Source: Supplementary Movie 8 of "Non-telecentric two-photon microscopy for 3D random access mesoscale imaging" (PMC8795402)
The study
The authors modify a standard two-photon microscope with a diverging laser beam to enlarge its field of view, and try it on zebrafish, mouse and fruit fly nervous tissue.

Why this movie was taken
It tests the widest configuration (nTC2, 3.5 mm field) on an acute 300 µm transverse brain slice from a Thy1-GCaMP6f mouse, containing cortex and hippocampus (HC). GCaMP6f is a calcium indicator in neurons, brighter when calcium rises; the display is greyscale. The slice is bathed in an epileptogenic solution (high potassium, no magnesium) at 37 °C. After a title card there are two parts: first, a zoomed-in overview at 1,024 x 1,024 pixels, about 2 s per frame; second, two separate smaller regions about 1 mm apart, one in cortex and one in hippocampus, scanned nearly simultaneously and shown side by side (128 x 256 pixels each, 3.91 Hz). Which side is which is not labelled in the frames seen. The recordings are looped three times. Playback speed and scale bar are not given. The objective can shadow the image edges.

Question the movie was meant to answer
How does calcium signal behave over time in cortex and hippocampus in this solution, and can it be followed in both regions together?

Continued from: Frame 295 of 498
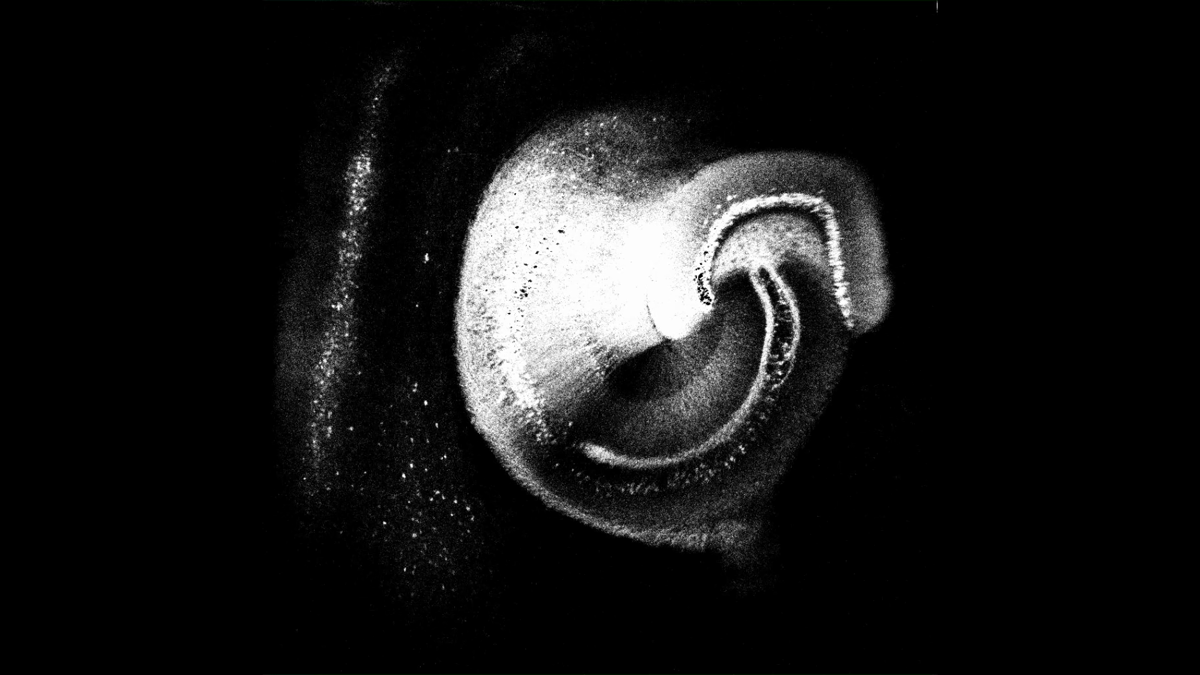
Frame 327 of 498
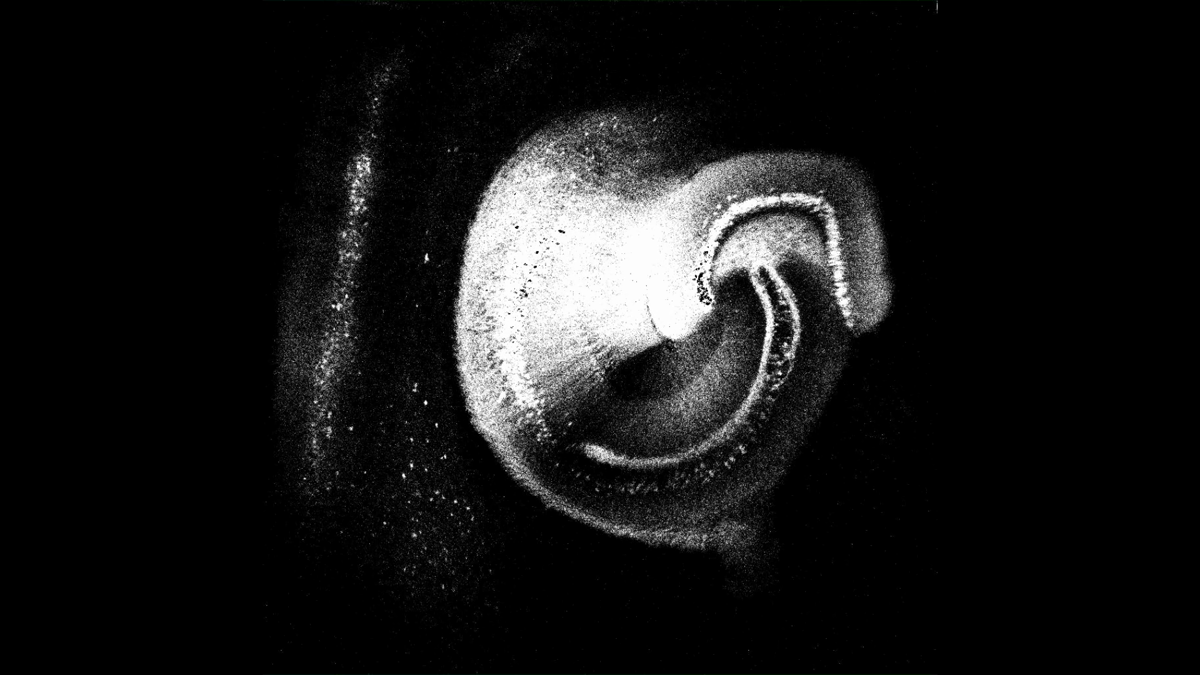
Cortex repeats its two closely spaced bursts, near frames 309 and 315, as the third pass runs out. The diffuse signal around the deep cortical cells rises by about 60% and then 40%, reporting calcium in many fine dendrites and axons, while the brightest cell bodies change little. CA3 shows only a weak rise afterwards, near 317. CA1 keeps its border with CA3 and its saturated core throughout.

At the end CA1's outer layers look less filled in and grain increases everywhere, as at the end of each pass. Cortical haze has already faded by then, so this is not a synchronous calcium fall.

The overview therefore shows that both regions burst in this bath, with three clear cortical and three clear CA3 rises in each pass, about 80 s if every scan is shown. It gives no reliable count, because brief bursts between or beside the scanned lines go unseen, and no reliable order between regions.

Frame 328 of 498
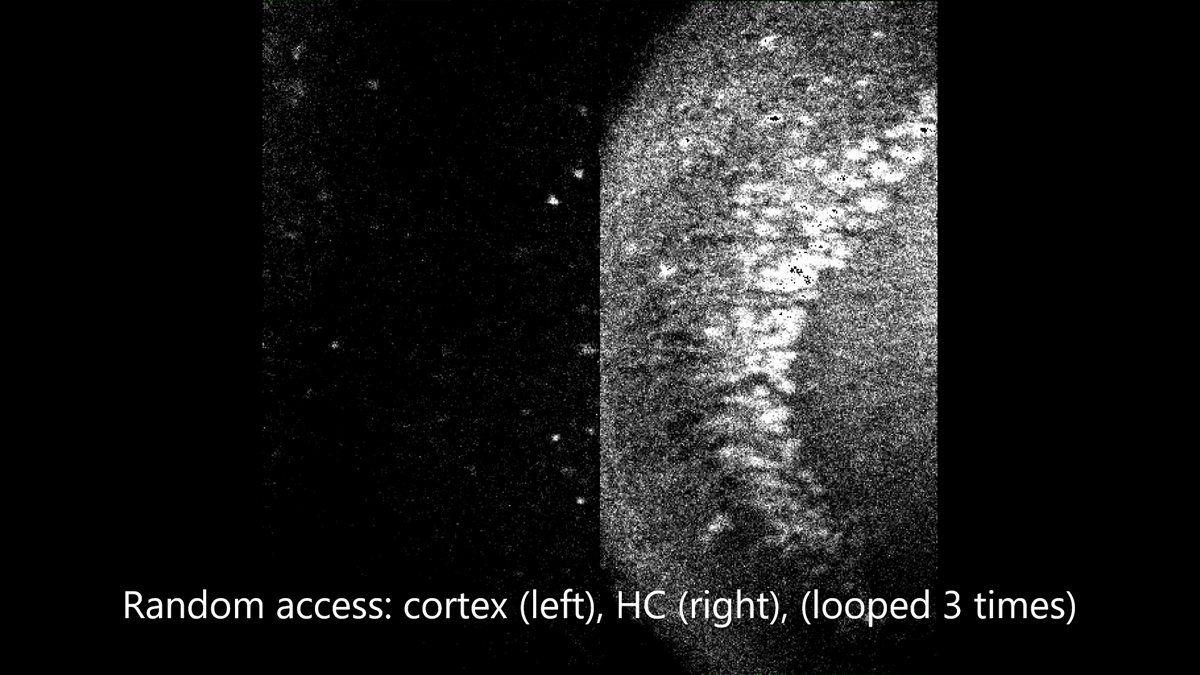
The recording now switches to the faster paired regions, so the jump from the overview is not a calcium event, and one frame cannot show whether any neuron is firing. The caption settles the sides: cortex left, hippocampus right.

The hippocampal strip is probably CA1. Pyramidal cell bodies form a curved, packed layer, with basal dendrites and a few scattered labelled cells on the outer side and apical dendrites on the inner side. These dendritic layers are now well below saturation, so a population burst should brighten them visibly; the brightest cell bodies still overflow and could hide rises.

Cortex offers only a few separate labelled cells, probably deep-layer neurons, with little diffuse signal. A cortical burst may therefore appear as single cells flashing, while unlabelled neurons go unseen.

A discharge crossing about 1 mm at tens of millimetres per second would take less than one 0.26 s scan, so coincident rises would not reveal which region led.

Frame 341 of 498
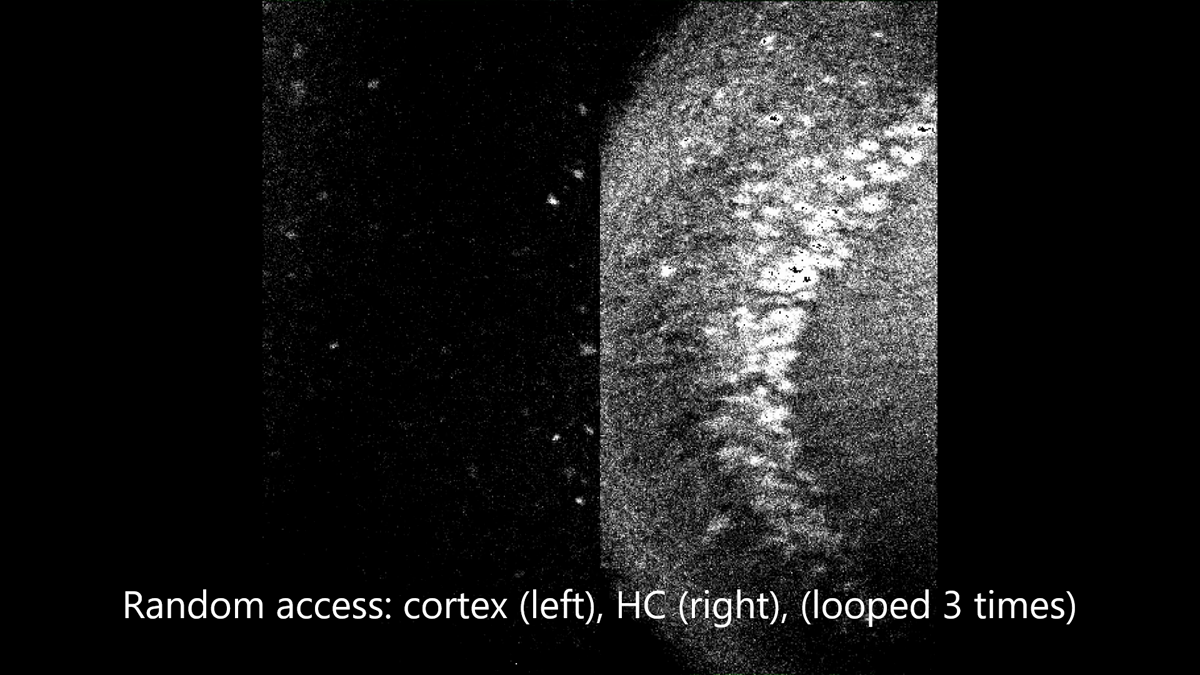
Hippocampus fires a brief population burst midway through this stretch, while cortex stays dark. At frames 337–338, the first large calcium rise of the paired scans, CA1 brightens most at the end of the strip that probably lies nearest CA3: by about a quarter in the pyramidal cell layer and by half in the neighbouring apical dendrites. Almost all of it has gone one image later.

Each image is held for two movie frames, so at 3.91 Hz the burst lasts no more than about 0.5 s and this interval under 2 s. Such a short event fits an interictal-like discharge. In low-magnesium hippocampal slices these last about 0.2 s, usually begin in CA3 and spread to CA1 (PMC3960561), so Schaffer-collateral input to apical dendrites is a plausible drive, although CA3 itself is not in view.

Basal dendrites brighten only slightly, and faintly one image earlier. No cortical cell flashes with the burst, but in the last image cortex's edge farthest from the hippocampal panel begins to lift.

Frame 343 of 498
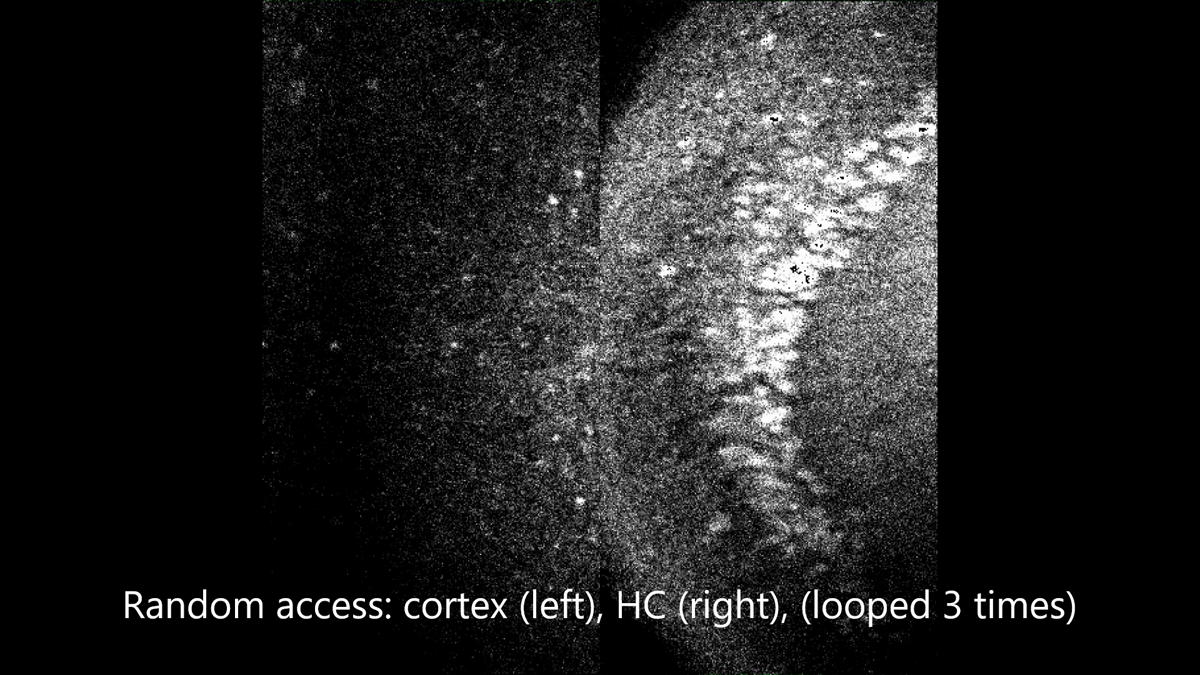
Cortex fires a population burst, about 0.8 s after the hippocampal one. Within a single image (about 0.26 s), diffuse GCaMP6f signal fills much of the previously dark cortical strip, strongest on the side next to the hippocampal panel, and many faint cell bodies begin to emerge. The hippocampal dark corner does not lift, which argues against a global brightness change.

The haze probably reports calcium in dendrites and axons of many neurons, as recurrent glutamate release opens unblocked NMDA receptors and depolarisation opens voltage-gated channels. Only the far edge was lit in the image before; this probably means the burst began as that scan was finishing, so it should not be read as spread from that edge. Spreading depolarisation would be far too slow.

Hippocampus does not change with this burst. When hippocampal discharges pace neocortex in other zero-magnesium slices, the lag is only about 60–70 ms (PMC6441889), so a 0.8 s gap looks unlike tight pacing. With one pair, the order could be chance.

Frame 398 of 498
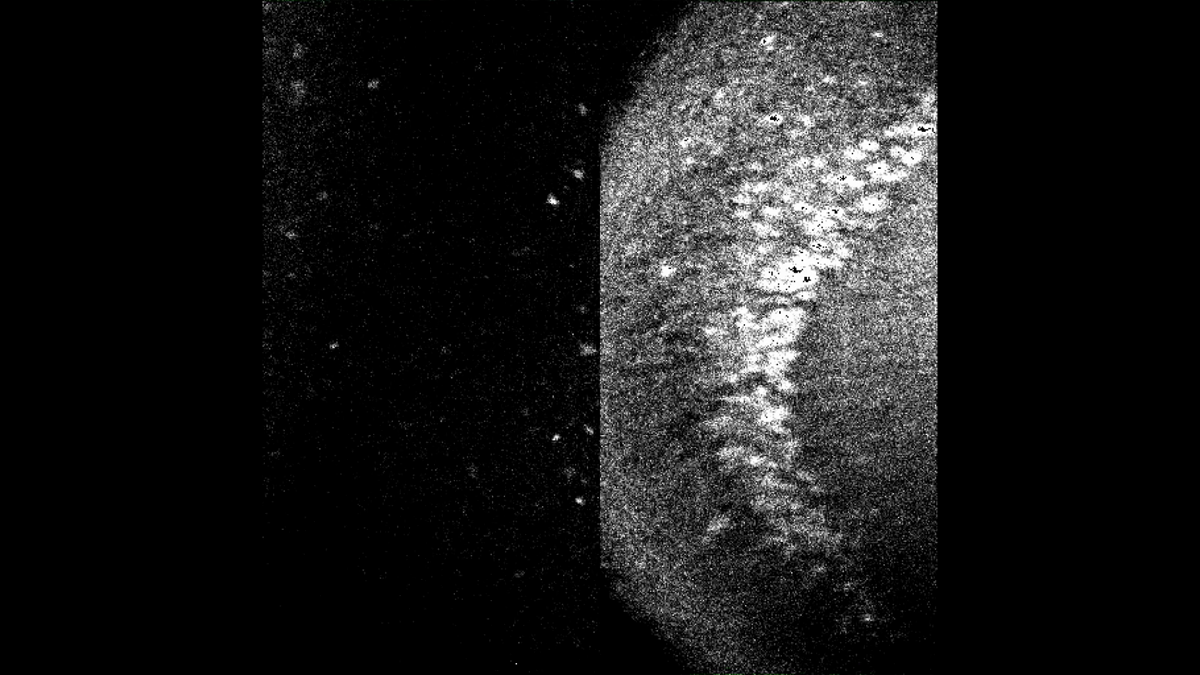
Cortex clears its burst quickly, then hippocampus fires twice more while cortex stays quiet. Cortical neuropil falls to about a third within two images and a tenth within three (about 0.8 s). Cell bodies peak one image later than neuropil and take about 1.3 s more to fall below a tenth, with one neuron lit longer. Thin processes probably clear calcium faster because they have more extruding membrane per volume.

CA1 bursts again at 367–370, about 4 s after its first burst, then about 2 s later at 383–384, its strongest, with a 39% rise in the cell layer nearest CA3. The recording restarts at 385, so the third decay is not shown, and the rise at 394–395 is the first burst replayed.

At 367 the basal side brightens one image before the apical side, but the boundary is straight and cuts across the layers. It probably marks how far the scan had gone when the burst began. Hippocampal bursts without cortical ones argue against one shared rhythm.

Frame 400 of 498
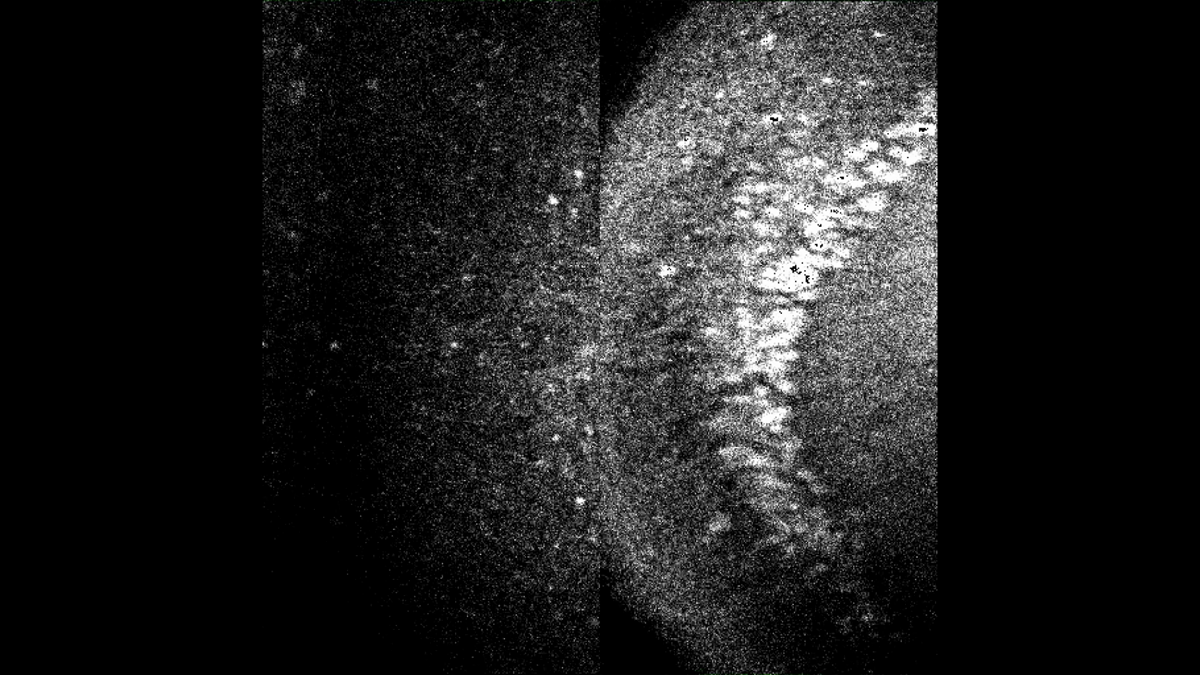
Cortex shows the population burst again, but this is the same discharge replayed. Diffuse calcium signal returns within a single image, and the rise comes exactly 57 frames after the first. Three equal passes through the paired recording each last 57 frames (29 images, about 7.4 s at 3.91 Hz), so this repeat gives no evidence of rhythmic bursting or of its interval.

The replay does sharpen the early phase. Neuropil brightens broadly while only a few new cell bodies stand out, and the standing bright neurons change little. Thin dendrites and axons gain calcium concentration quickly because they have much membrane for little volume, whereas cell bodies probably fill more slowly. The haze weakens away from the hippocampal side, perhaps from sparser labelled processes, weaker recruitment or edge shadowing.

Hippocampal cell-body and dendritic layers do not change with this rise. Their own burst came three images earlier, so the two regions are active close together but not in the same image.

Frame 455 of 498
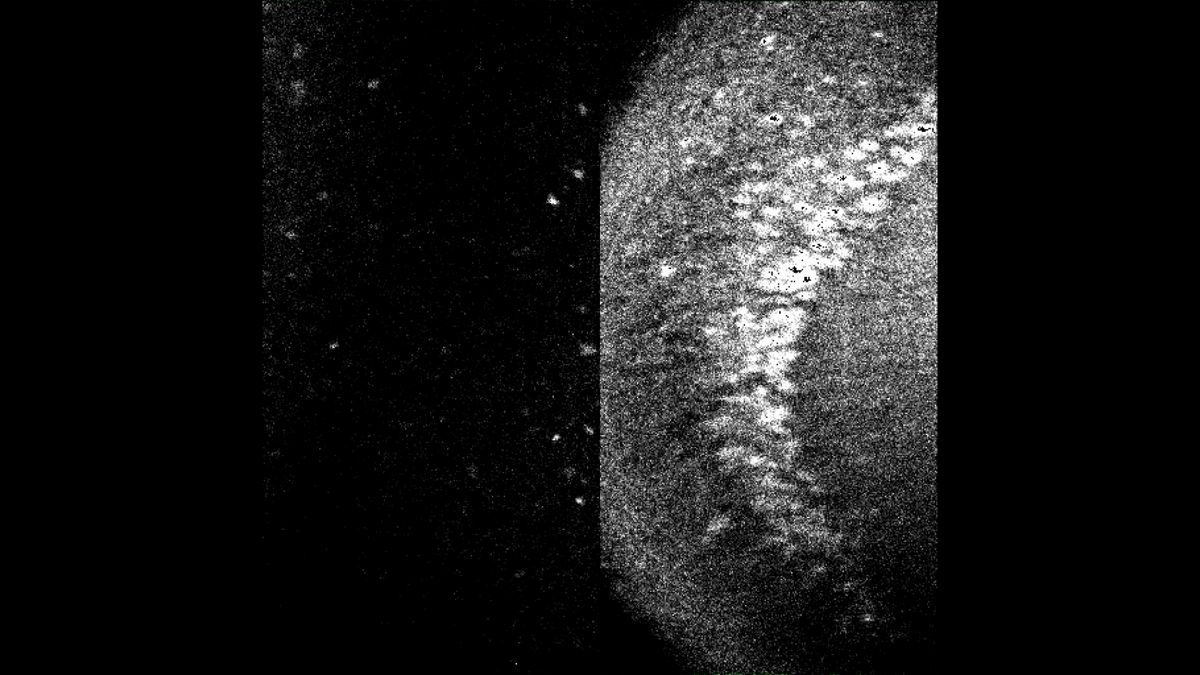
Cortical neurons clear the replayed burst while hippocampus goes through its second and third bursts again. In cortex the neuropil haze falls to a tenth of its peak about 0.8 s after onset, when many small cell bodies still stand out; most of these fade over the following second, and one neuron lingers. This time course is close to what GCaMP6f's own decay allows, so prolonged firing is not needed to explain it.

CA1's cell layer and dendrites brighten at 424–427 and at 440–441, and the earliest burst returns at 451–452 after the restart at 442. In the first and second bursts the gain is largest at the end nearest CA3, including the apical dendrites there. Cortex shows nothing in any of these images, so hippocampal bursts do not require cortex to fire with them.

Cortex makes no second comparable burst in the remaining 5 s or so of the pass. Its interval is therefore unknown, and a longer refractory period is only a guess.

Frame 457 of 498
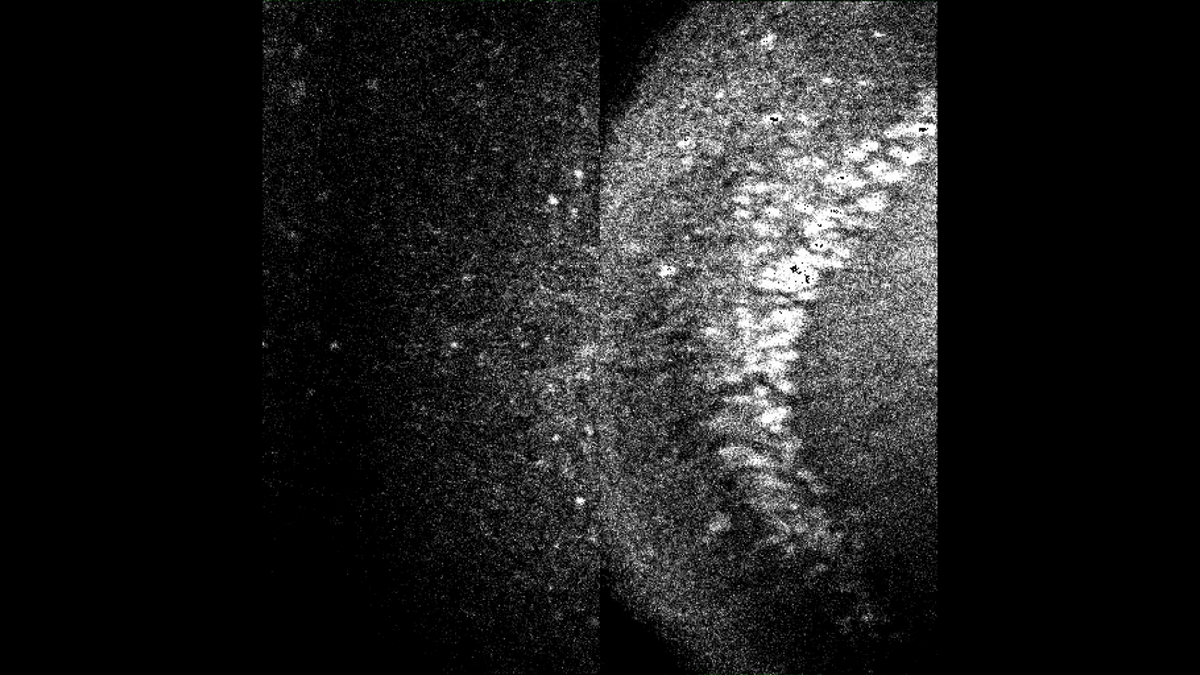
Cortex shows the same population burst for the third time, and this is again a replay. Diffuse calcium signal returns within one image, exactly 57 frames after the last rise, as that one was after the first. The evidence is therefore one cortical discharge in about 7.4 s of unique recording, with no measurable rhythm.

The haze spreads across cortical neuropil between the standing bright cells, which change little, while a few small cell bodies emerge. This fits many neurons being depolarised together through recurrent glutamate release, though cells slightly out of focus may contribute to the haze. Its apparent merging with the hippocampal basal dendrites is not activity crossing between regions, because the panels are about 1 mm apart in the slice.

Hippocampal layers stay at baseline in this image, having burst three images before. The order, hippocampus then cortex about 0.8 s later, is the same single pair seen again, so it cannot show that one drove the other.

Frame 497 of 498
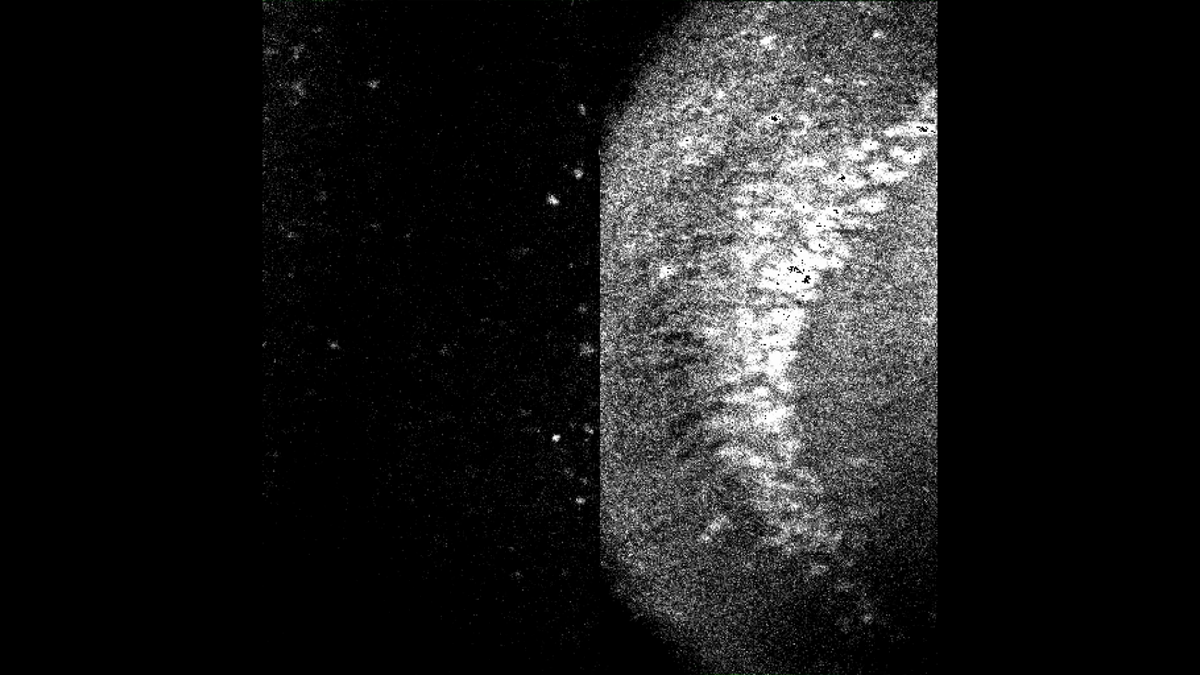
Hippocampal neurons fire twice more while cortex recovers and stays quiet, both events being repeats from the earlier passes. CA1 brightens at 481–484, about 3 s after the cortical burst, and again about 2 s later in the last image, at 497–498. This last burst is the strongest: the pyramidal cell layer nearest CA3 rises by about 40%, cell bodies merge into a continuous band, and the basal dendrites fill in by about 15%. Cortical cells do not brighten, so a global display change is excluded.

The apical side seems to lag, but the bright area ends at a nearly straight edge cutting across the layers. The scan had probably already passed the apical columns when the burst began, so basal dendrites need not have led.

Cortex has meanwhile cleared its neuropil within about 1 s and most cell bodies soon after. The regions can discharge separately under the same bath, but one cortical event cannot establish independence, and the last burst's decay is cut off.

